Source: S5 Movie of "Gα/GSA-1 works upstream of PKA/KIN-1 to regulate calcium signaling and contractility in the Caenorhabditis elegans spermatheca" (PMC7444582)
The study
The authors alter G-protein and protein kinase A signaling in C. elegans hermaphrodites by RNAi or mutation, film the spermatheca (the contractile tube that stores sperm and where oocytes are fertilized), and test what these signals do to its calcium and contractions.

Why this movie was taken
It looks at a spermatheca with no oocyte or embryo inside, in an animal carrying gsa-1(ce94), a gain-of-function allele that keeps the Gαs protein GSA-1 more active. The spermatheca expresses the calcium sensor GCaMP3 (brighter when calcium rises). Intensity is shown in false color; the scale appears to run from black and blue (low) through purple and red to orange and yellow (high). Single panel, widefield fluorescence, young adult immobilized with beads. One frame per second, clock from 1 to 200 s; scale bar 10 µm. The methods say movies are oriented with the spermatheca-uterine valve on the right, but captions of other movies in the set put the oocyte entry side on the right, so the orientation here is unsure. Part of the caption mentions oocyte entry, which conflicts with its title and the main text.

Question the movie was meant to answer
What does calcium do over time, and where, in a GSA-1 gain-of-function spermatheca that holds no oocyte?

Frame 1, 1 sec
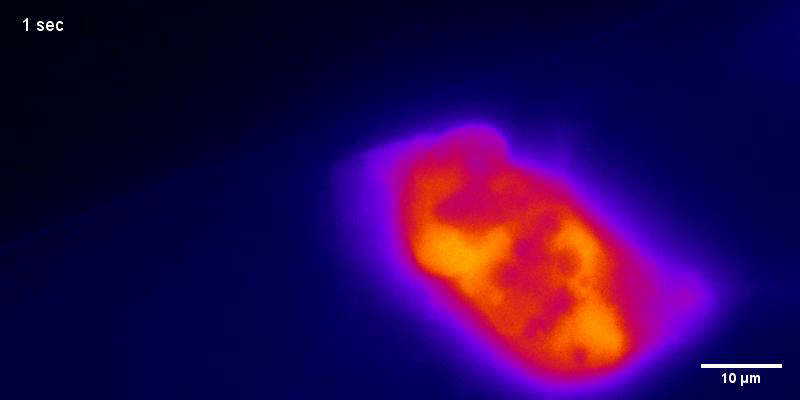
The spermatheca is a tube of contractile myoepithelial cells: a distal neck that admits the oocyte, a bag that stores sperm and hosts fertilization, and a valve leading to the uterus. In wild-type animals, oocyte entry stretches the bag. Phospholipase C then makes IP3, which releases calcium from the ER, and calcium together with Rho signaling activates myosin to push the embryo into the uterus. GSA-1 (Gαs) is expected to stimulate adenylyl cyclase, raising cAMP and freeing the catalytic subunit of PKA. Here GSA-1 is overactive and no oocyte is present, so the movie asks whether this pathway can drive calcium without the usual stretch.

At this moment the tissue is a collapsed sac about 45 to 50 µm long including its dim ends, with no smooth, distended outline of an oocyte inside. GCaMP3 signal is already strong but uneven, highest in a patch along one flank and others toward the narrow end of the bag, and weaker at both tissue ends. If the animal was filmed the same way round as in the paper's wild-type movie, where the oocyte enters opposite the valve, the broad end is distal and the narrow end is probably the valve side. The dimmer gaps are probably folds, lumen, sperm or nuclei. One frame cannot separate raised calcium from thicker, overlapping cells or higher sensor expression, since widefield light sums through the folded wall; changes over time will have to decide.

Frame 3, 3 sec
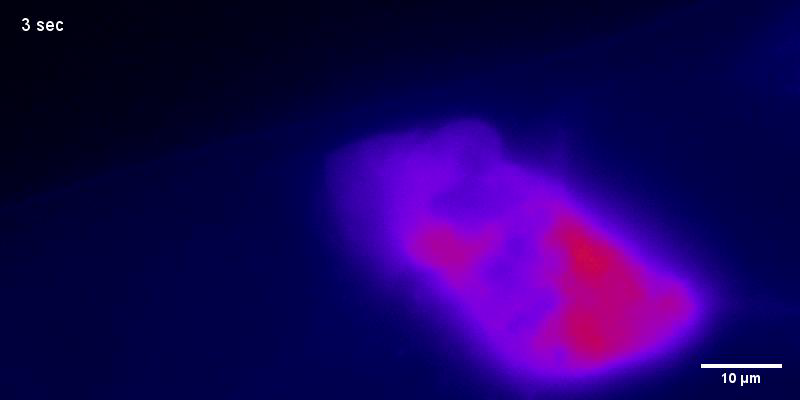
The bag cells are coming down from a calcium transient that was already under way when the movie began. GCaMP3 falls across most of the bag within two seconds, with the largest drop by 2 s, so much of the earlier strong signal was raised calcium. The cells are probably pumping calcium back into the ER through SERCA and out across the plasma membrane. The same flank patches stay brighter than their surroundings as they dim, so thickness or sensor level probably contributes to that pattern.

The narrow end beyond the bag's second bright patch does the opposite: its GCaMP3 signal rises while the rest falls. Bleaching or a drop in illumination would not explain this. Calcium may be passing between cells, perhaps through gap junctions, or these cells may be firing later on their own. The tip and the bag shift 1–2 µm toward the broad end together, and the distance between them does not shrink, so this is displacement of the sac and not yet a sign of local contraction. With no oocyte visible, stretch is an unlikely trigger, but one transient does not show that GSA-1 caused it.

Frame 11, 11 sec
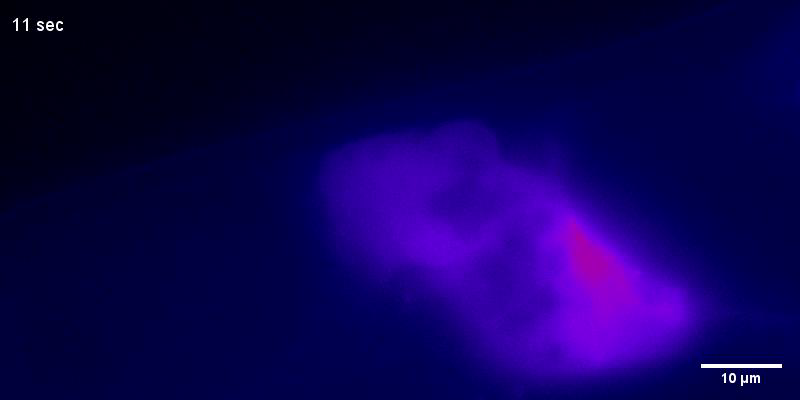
The calcium transient ends in sequence: the bag cells recover first and the narrow end last. GCaMP3 in the middle and broad end of the bag falls to a dim plateau by about 6 s. The narrow tip keeps rising to a peak near 6 s, then drops sharply by 10–11 s. This delay fits calcium release spreading cell to cell toward that end, probably through gap junctions carrying IP3 or calcium, though slower clearance or independent firing there is possible.

The patch at the broader end of the bag fades nearly to the level of its neighbours, so it was mostly raised calcium. The flank wedge near the tip is last to fade, and may combine residual calcium with thicker tissue.

As tip calcium peaks, the tip looks rounder and the whole sac shifts about 1 µm toward its broad end, then partly returns. The bag-to-tip distance stays near 33 µm, so the movement gives no evidence that the tip itself shortens.

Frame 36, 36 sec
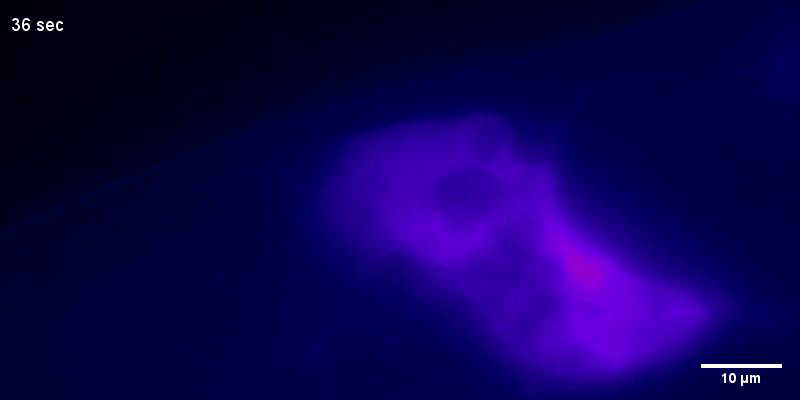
The spermatheca is now quiet: its cells hold calcium near baseline for about 25 s, with no new transient. The flank wedge loses most of its remaining excess GCaMP3 signal by 15–19 s, then stays slightly brighter than its surroundings. The early fade was residual calcium being cleared, while the steady remainder more likely reflects thicker or folded tissue, or more sensor, though locally higher resting calcium is possible. So overactive GSA-1 does not hold calcium continuously high here; any drive it gives would have to appear as separate transients.

Shape changes more slowly than calcium. Between about 27 and 35 s the narrow tip lengthens by roughly 2 µm and tapers, the flank beside the wedge becomes concave, and the broad end's shoulder rounds off. This comes some 20 s after tip calcium fell, so slow relaxation of myosin is only one possibility. The faint body outline also shifts, so pulling by neighbouring tissue or slight worm movement could contribute.

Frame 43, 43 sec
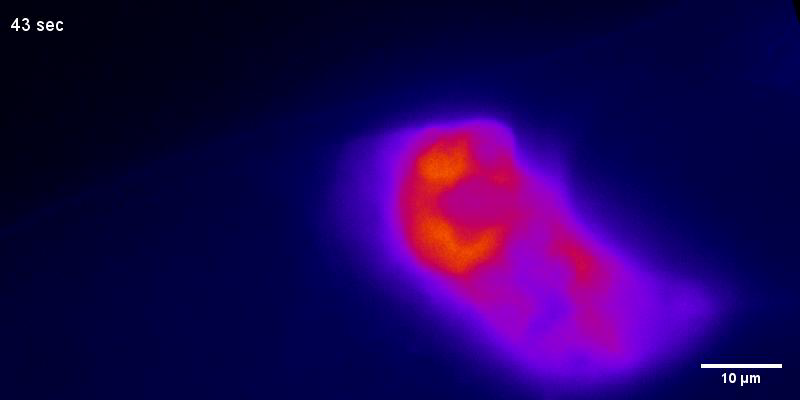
The spermatheca fires a second calcium transient with no oocyte visible to stretch it, and this time the movie catches the start. GCaMP3 first rises at 37–38 s in bag cells near the broad end, in the arm beside the dark gap that faces the mid-bag. The arm nearest the broad end's shoulder joins a second or two later. By 41 s these cells form a bright crescent around the gap, and the signal climbs steeply and is still rising at 43 s. A slow start followed by acceleration fits IP3-receptor release amplified by calcium itself; whether PKA sensitizes that step is a guess.

The mid-bag and flank wedge follow more weakly by 41–43 s, while the narrow tip stays near baseline. The order supports spread from the broad end, as inferred for the first transient.

The broad end is not all one responding group, because its outermost cap stays dim behind a distinct border. These are probably different cells, perhaps the distal neck if this end is the oocyte-entry side. The outline changes little beyond a 1 µm shift of the cap, so clear contraction has not yet followed.

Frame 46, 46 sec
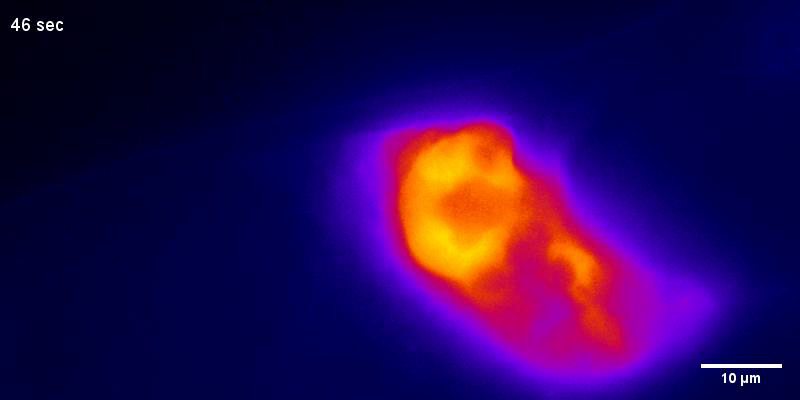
The second transient is now recruiting most of the bag, with calcium still climbing at 46 s. The broad-end cells remain in the lead: their GCaMP3 crescent closes into a ring by 45–46 s, as the side nearest the concave flank joins. The dim centre rises in parallel, so it is not simply empty lumen; responding cells above or below it, or their out-of-focus light, probably contribute.

The flank wedge brightens first as a short hook, then as a strand reaching toward the narrow end, while the mid-bag between wedge and ring rises less. This fits calcium or IP3 passing between cells, perhaps preferentially along the flank. However, a simultaneous rise seen through thicker folds could look similar, so the route is uncertain.

The narrow tip gains little and the outermost cap stays comparatively dim. The outline barely changes despite eight seconds of rising calcium, so any contraction lags or remains too weak to reshape this empty sac.

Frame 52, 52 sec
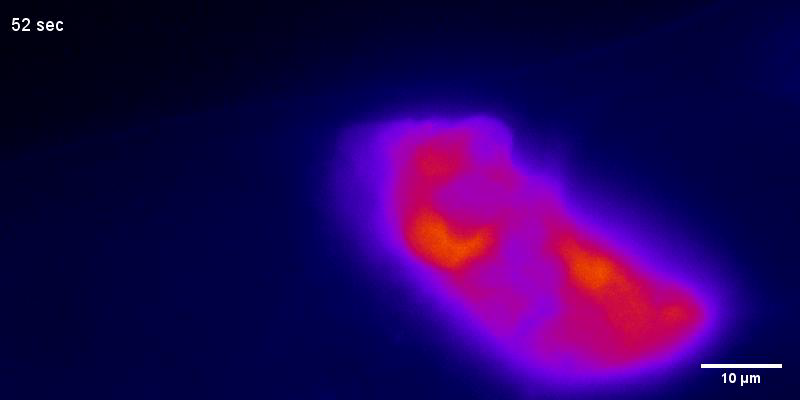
The second transient peaks in the bag at about 47–48 s, then collapses, while calcium in the narrow tip climbs, repeating the order of the first transient. GCaMP3 in the broad-end cells falls slightly by 49 s and steeply from 50 to 52 s, about as fast as it rose in its steep phase. Calcium release has probably shut off, perhaps through IP3-receptor inactivation, leaving SERCA to refill the ER.

Recovery is uneven: the ring reopens on the concave-flank side, which joined last, while the crescent facing the mid-bag stays bright longest. The wedge peaks with the bag at about 47 s but loses less of its signal by 52 s. The tip begins its clear rise around 47–49 s, about ten seconds after the bag, and is still rising at 52 s. Two repeats of this order favour coupling from bag to tip over chance independent firing, though intrinsically slower tip cells remain possible.

The tapered tip looks blunter as its calcium rises. Its distance from the bag does not change, so this may be brightening of its base and edges more than contraction.

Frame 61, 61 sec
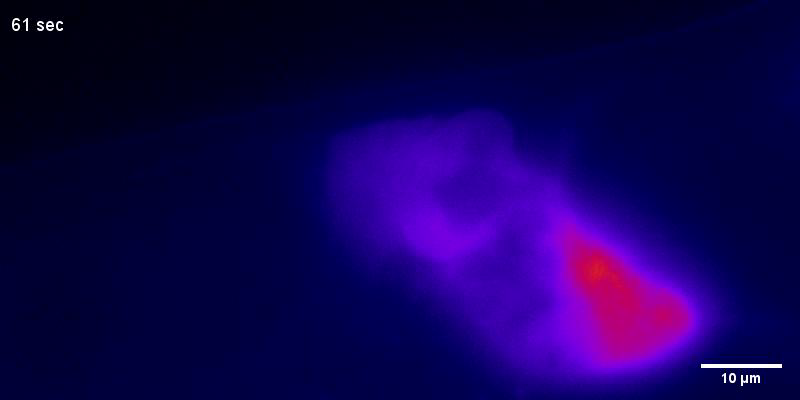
The narrow end now fires its own full calcium transient while the bag recovers. GCaMP3 in the bag drops to a dim level by about 57 s, leaving a faint crescent, yet the tip keeps rising to a peak near 56–57 s, about nine seconds after the bag's. It then falls quickly from 59 to 61 s. Calcium leaking from a recovering bag could hardly sustain that rise, so these cells are probably releasing their own ER calcium, perhaps triggered by IP3 or calcium from the bag.

The wedge takes part in both events. It had peaked with the bag at 47 s; now its upper part fades slowly while its lower part brightens again with the tip, inside one sharply bounded triangle. The simplest reading is that bag cells and narrow-end cells overlap there in projection, each group firing at its own time. If this is the uterine side, the triangle may be the valve, which is a syncytium in adults [PMC6473838] and would be expected to fire as a unit.

Near the peak, the tip and the bag both shift about 1 µm toward the broad end with no shortening between them, so the movement looks like displacement of the empty sac.

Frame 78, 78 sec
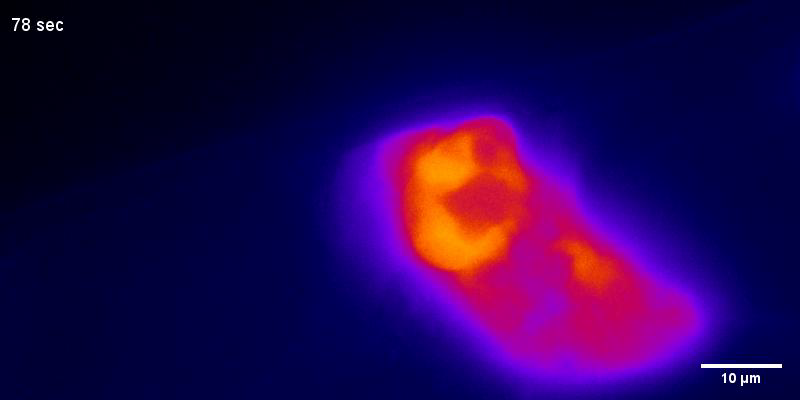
The spermatheca recovers only partly at its narrow end and then fires a third calcium transient, still with no visible oocyte to stretch it. Tip and wedge GCaMP3 levels off by 67–69 s, but the tip remains roughly 15–25% above its earlier resting level. The whole tissue stays quiet to about 72 s. By 75 s the broad-end cells again form a bright crescent, about 35 s after the second onset. This return to the same region suggests a pacemaker-like area, with the pause perhaps set by ER refilling and IP3-receptor recovery. In the paper's wild-type movie the empty spermatheca shows no transient in the roughly 40 s before its oocyte enters, so repeated firing like this is probably unusual, though that is one short comparison.

Spread is now faster. The wedge and tip are already rising by 75 s, and by 78 s nearly the whole bag and tip are elevated, though the broad end stays brightest. The tip's earlier ten-second lag was therefore not a fixed property of slow cells; leftover calcium may have left the tip closer to threshold, or coupling may vary. Glare from the bag may add some signal, but hardly explains the distant tip's rise.

The outermost cap again stays comparatively dim. The bag-to-tip distance shortens by 1–2 µm from 58 to 70 s, after tip calcium has peaked; a delayed contraction could do this, but so could slow reshaping of the empty sac.

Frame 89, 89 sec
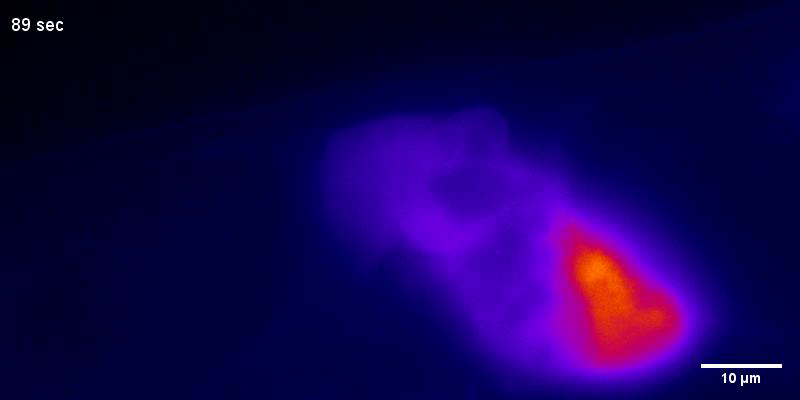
The third transient engages the whole spermatheca, but its cells switch off at different times. GCaMP3 climbs almost together everywhere, peaking at 81 s in the broad end, 82 s in the wedge and 84–85 s in the tip. The bag then collapses to a dim level by 87 s, with the crescent facing the mid-bag again last to fade, while wedge and tip stay high and only dim moderately by 89 s. Because these cells rose almost together, delayed firing alone cannot explain the narrow end's late recovery. They probably release calcium longer or clear it more slowly, and the sharp border with the quiet mid-bag argues that coupling there does not equalize calcium.

From 83 to 89 s the tip and the dark gap in the bag both move about 2 µm toward the broad end, and the distance between them hardly changes. The empty sac is being displaced, with no measurable shortening near the tip even though calcium there is high. What moves it, contraction elsewhere, neighbouring tissue or the worm, is not clear. The tissue still shows no large constriction.

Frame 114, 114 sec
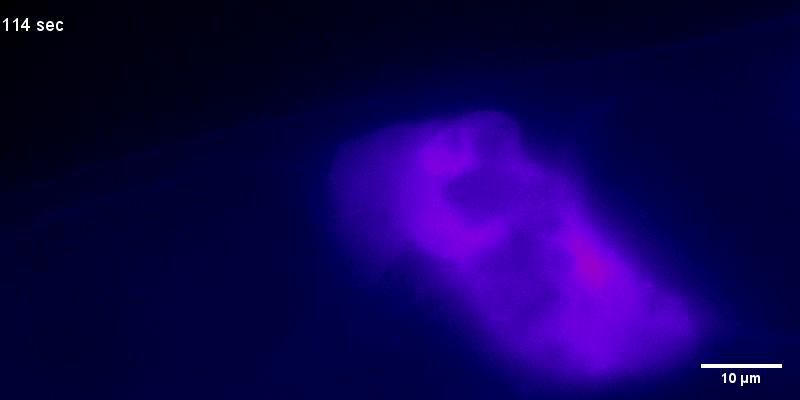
The narrow end shuts off its calcium, the spermatheca rests, and the broad-end cells then start a fourth transient, again with no visible oocyte. Wedge and tip GCaMP3 falls steeply from 89 to 93 s and nears baseline by 97 s. Once begun, this drop is fast, so longer release explains the tip's late recovery better than slow clearance. This time the tip falls back to its full resting level.

All regions then stay low until about 111 s. By 114 s the crescent around the dark gap has begun to brighten again, with the wedge and mid-bag rising only slightly and the outermost cap still dim. This third visible start from the same broad-end crescent, about 40 s after the last, strengthens the case for a pacemaker-like region with a fairly regular cycle, probably timed by store refilling and IP3-receptor recovery.

During the quiet phase the tip moves outward by about 1–1.5 µm and the rest of the sac moves the same way. The distance from bag to tip stays near 33 µm, so this is mainly the sac drifting back and not a relaxing tip.

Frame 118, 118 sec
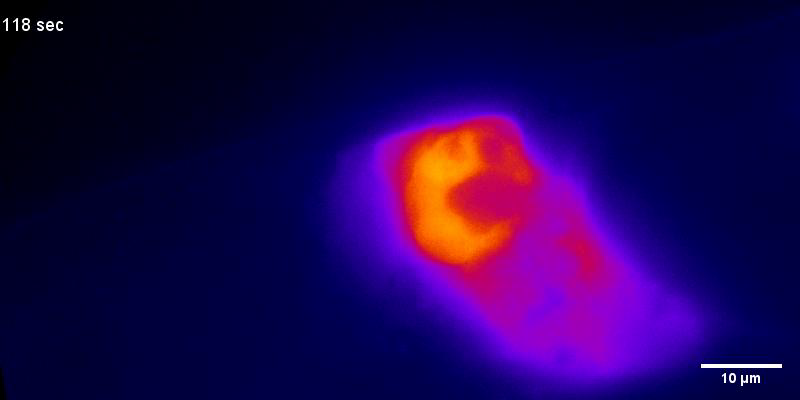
The broad-end cells drive the fourth transient into its steep phase, and a smaller group within them leads. GCaMP3 jumps at 115–116 s in the crescent arm nearest the broad end's shoulder. The rest of the crescent, down to the arm facing the mid-bag, trails by about a second or less and nearly catches up by 118 s. The second transient began in the arm facing the mid-bag, so the starting point appears to move within the crescent, as expected if several coupled cells are close to threshold. Calcium-amplified IP3-receptor release probably carries the rise onward, although thicker tissue could exaggerate one arm's lead.

The concave-flank side of the ring joins more weakly at 116–117 s. The mid-bag follows at 117–118 s, first where it borders the crescent, as expected for cell-to-cell spread, though some glow is scattered light. The wedge rises modestly, but the narrow tip stays near baseline, unlike its early rise in the third transient. Recruitment of the tip therefore varies while the starting region does not. The outermost cap again fails to respond, and the outline shows no clear contraction yet.

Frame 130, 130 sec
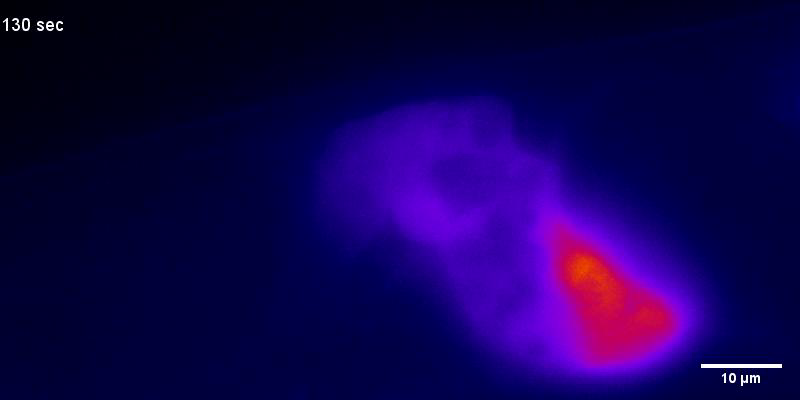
The fourth transient spreads through the bag, then hands over to the narrow end. Bag GCaMP3 peaks near 120 s, falls steeply by 126 s and is dim by 128 s. Within the crescent, the shoulder arm that led fades first and the arm facing the mid-bag last. Each cell group probably runs a similar release cycle and then shuts itself off, perhaps through IP3-receptor inactivation.

The tip begins rising only around 121–124 s, about ten seconds after the bag, and stays high to 130 s, again sharply bordered by the recovered mid-bag. The long lag of the second transient has returned, so tip recruitment really does vary from event to event. The wedge again shows both phases: it forms a bright hook by 120 s and peaks near 122 s with the bag, then its lower part holds or brightens again near 129 s with the tip. It may relay the signal, or bag and narrow-end cells may simply overlap there.

As tip calcium rises, the tip looks blunter and moves about 2 µm toward the broad end, but the bag moves further, up to 4 µm, so the distance between them grows. That is displacement of the sac, and part of it may come from realignment of the frames; it is not evidence that the tip contracts.

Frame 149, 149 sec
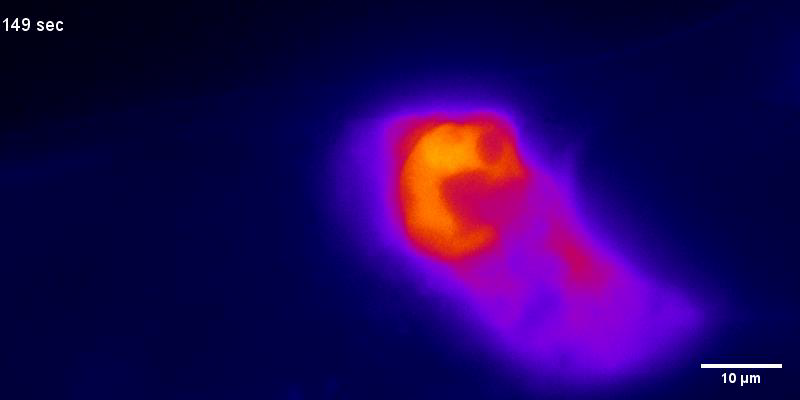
The narrow end shuts down, the spermatheca rests briefly, and the broad-end cells launch a fifth transient, again with no visible oocyte. Wedge and tip GCaMP3 falls fast until about 136 s, then slowly to near baseline by 143 s. As calcium drops, the tip and the broad end both move about 2–3 µm back toward the narrow end. The distance between them hardly changes, so this is mostly the sac returning.

The new onset shows one clear leader. At 145–146 s a rounded patch about 5 µm wide, in the shoulder arm that led the fourth transient, outshines the only slightly raised crescent. By 149 s the whole crescent is bright and the ring has begun to join. A single cell could start this event, although a thick cell body or fold could exaggerate its lead, and the second transient started in the other arm. The onset, roughly 32 s after the last, keeps the 30–40 s cycle.

Mid-bag and wedge are also rising by 149 s. The tip gains only slightly, which glare from the bag could explain. The outermost cap stays dim.

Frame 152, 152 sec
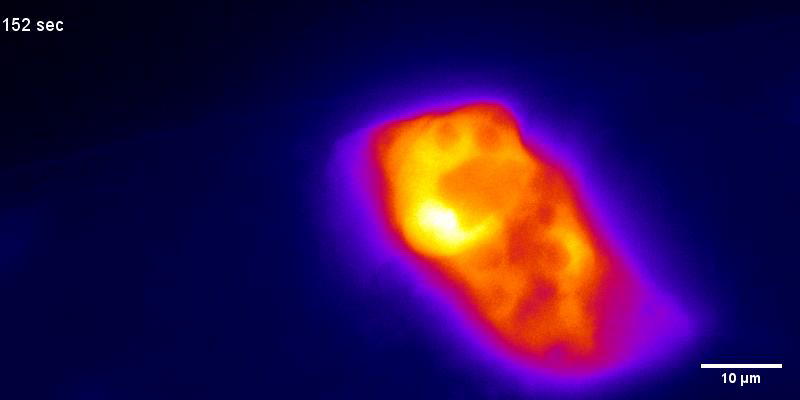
The fifth transient sweeps through nearly the whole bag in about three seconds, but the calcium rise stops sharply at the border with the narrow tip. From 150 s, GCaMP3 climbs along both sides of the mid-bag, in the strip next to the crescent and in the wedge's hook. By 152 s it reaches the far end of the bag, with the centre still dimmer. Calcium or IP3 may travel along both flanks, though side walls seen edge-on would also look brighter.

Within the crescent, the arm facing the mid-bag overtakes the shoulder arm that led, and by 152 s is brightest, near the top of the scale. The starter cell therefore need not release the most calcium; followers probably amplify the signal, although tissue thickness affects brightness.

The tip barely gains even beside a very bright bag, so glare adds little there and the tip lags once more. It shifts with the sac by about 1 µm without coming closer to the bag.

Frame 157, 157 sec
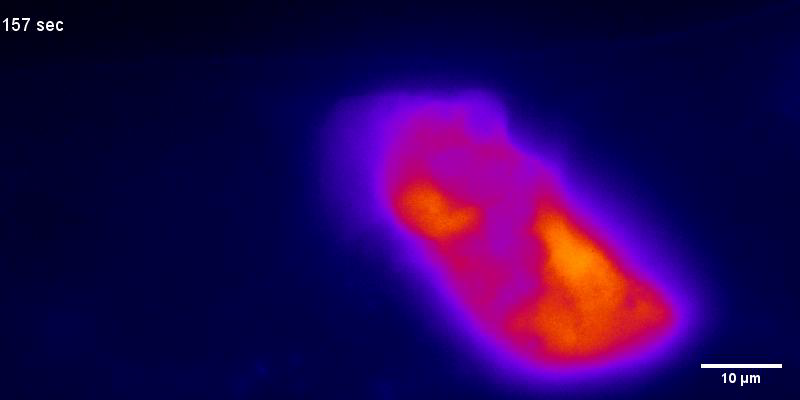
The fifth transient ends in the bag and passes to the narrow end. Broad-end GCaMP3 peaks around 151–153 s, slips through 155 s, then falls steeply at 156–157 s. The shoulder arm that led peaks and switches off first, while the arm facing the mid-bag is again last, so its cells probably hold their release channels open longest or had the highest peak to clear.

The wedge and the bag's far end rose with the bag and peak near 154 s, yet at 157 s they are still high beside the emptying mid-bag. The tip only starts climbing at 153–154 s and rises fastest at 154–158 s. Because it rises as the bag's glow fades, this is its own calcium. The late-recovering domain thus combines early starters with a late-starting tip: either the wedge relays the signal and prolongs its release, or bag and narrow-end cells overlap there.

The tip looks blunter and the whole sac, tip included, shifts 1–2 µm toward the broad end. The bag-to-tip distance does not shorten, so this fits displacement better than local contraction.

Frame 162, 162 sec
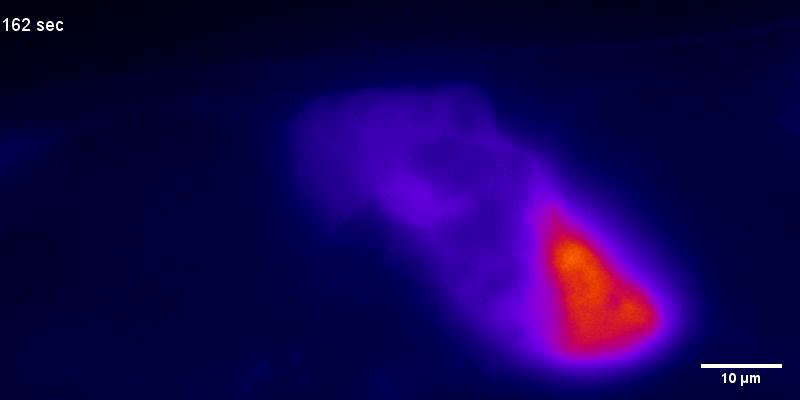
The narrow end reaches its own peak while the bag finishes shutting down. Bag GCaMP3 falls to a dim level by 159–160 s, and the crescent arm facing the mid-bag fades last again. The tip keeps brightening to about 159–160 s, six to seven seconds after the bag's peak, and then wedge and tip begin to dim together by 161–162 s, though both remain high.

The part of the bag's far end that was still high at 157 s drops out at 158–159 s, leaving a sharply bounded triangle of wedge and tip. Recovery thus moves cell group by cell group toward the tip, as expected if each closes its own release channels after a set time. The triangle then behaves as one unit, as a separate structure such as the valve would.

The tip moves about 2 µm toward the broad end as it brightens, but the rest of the sac moves as far, and the distance between tip and bag does not shrink. The outermost cap is carried further out at the same time. So the sac shifts as each transient ends, while shortening of the tip itself is not seen; movement of neighbouring tissue or the worm could be responsible.

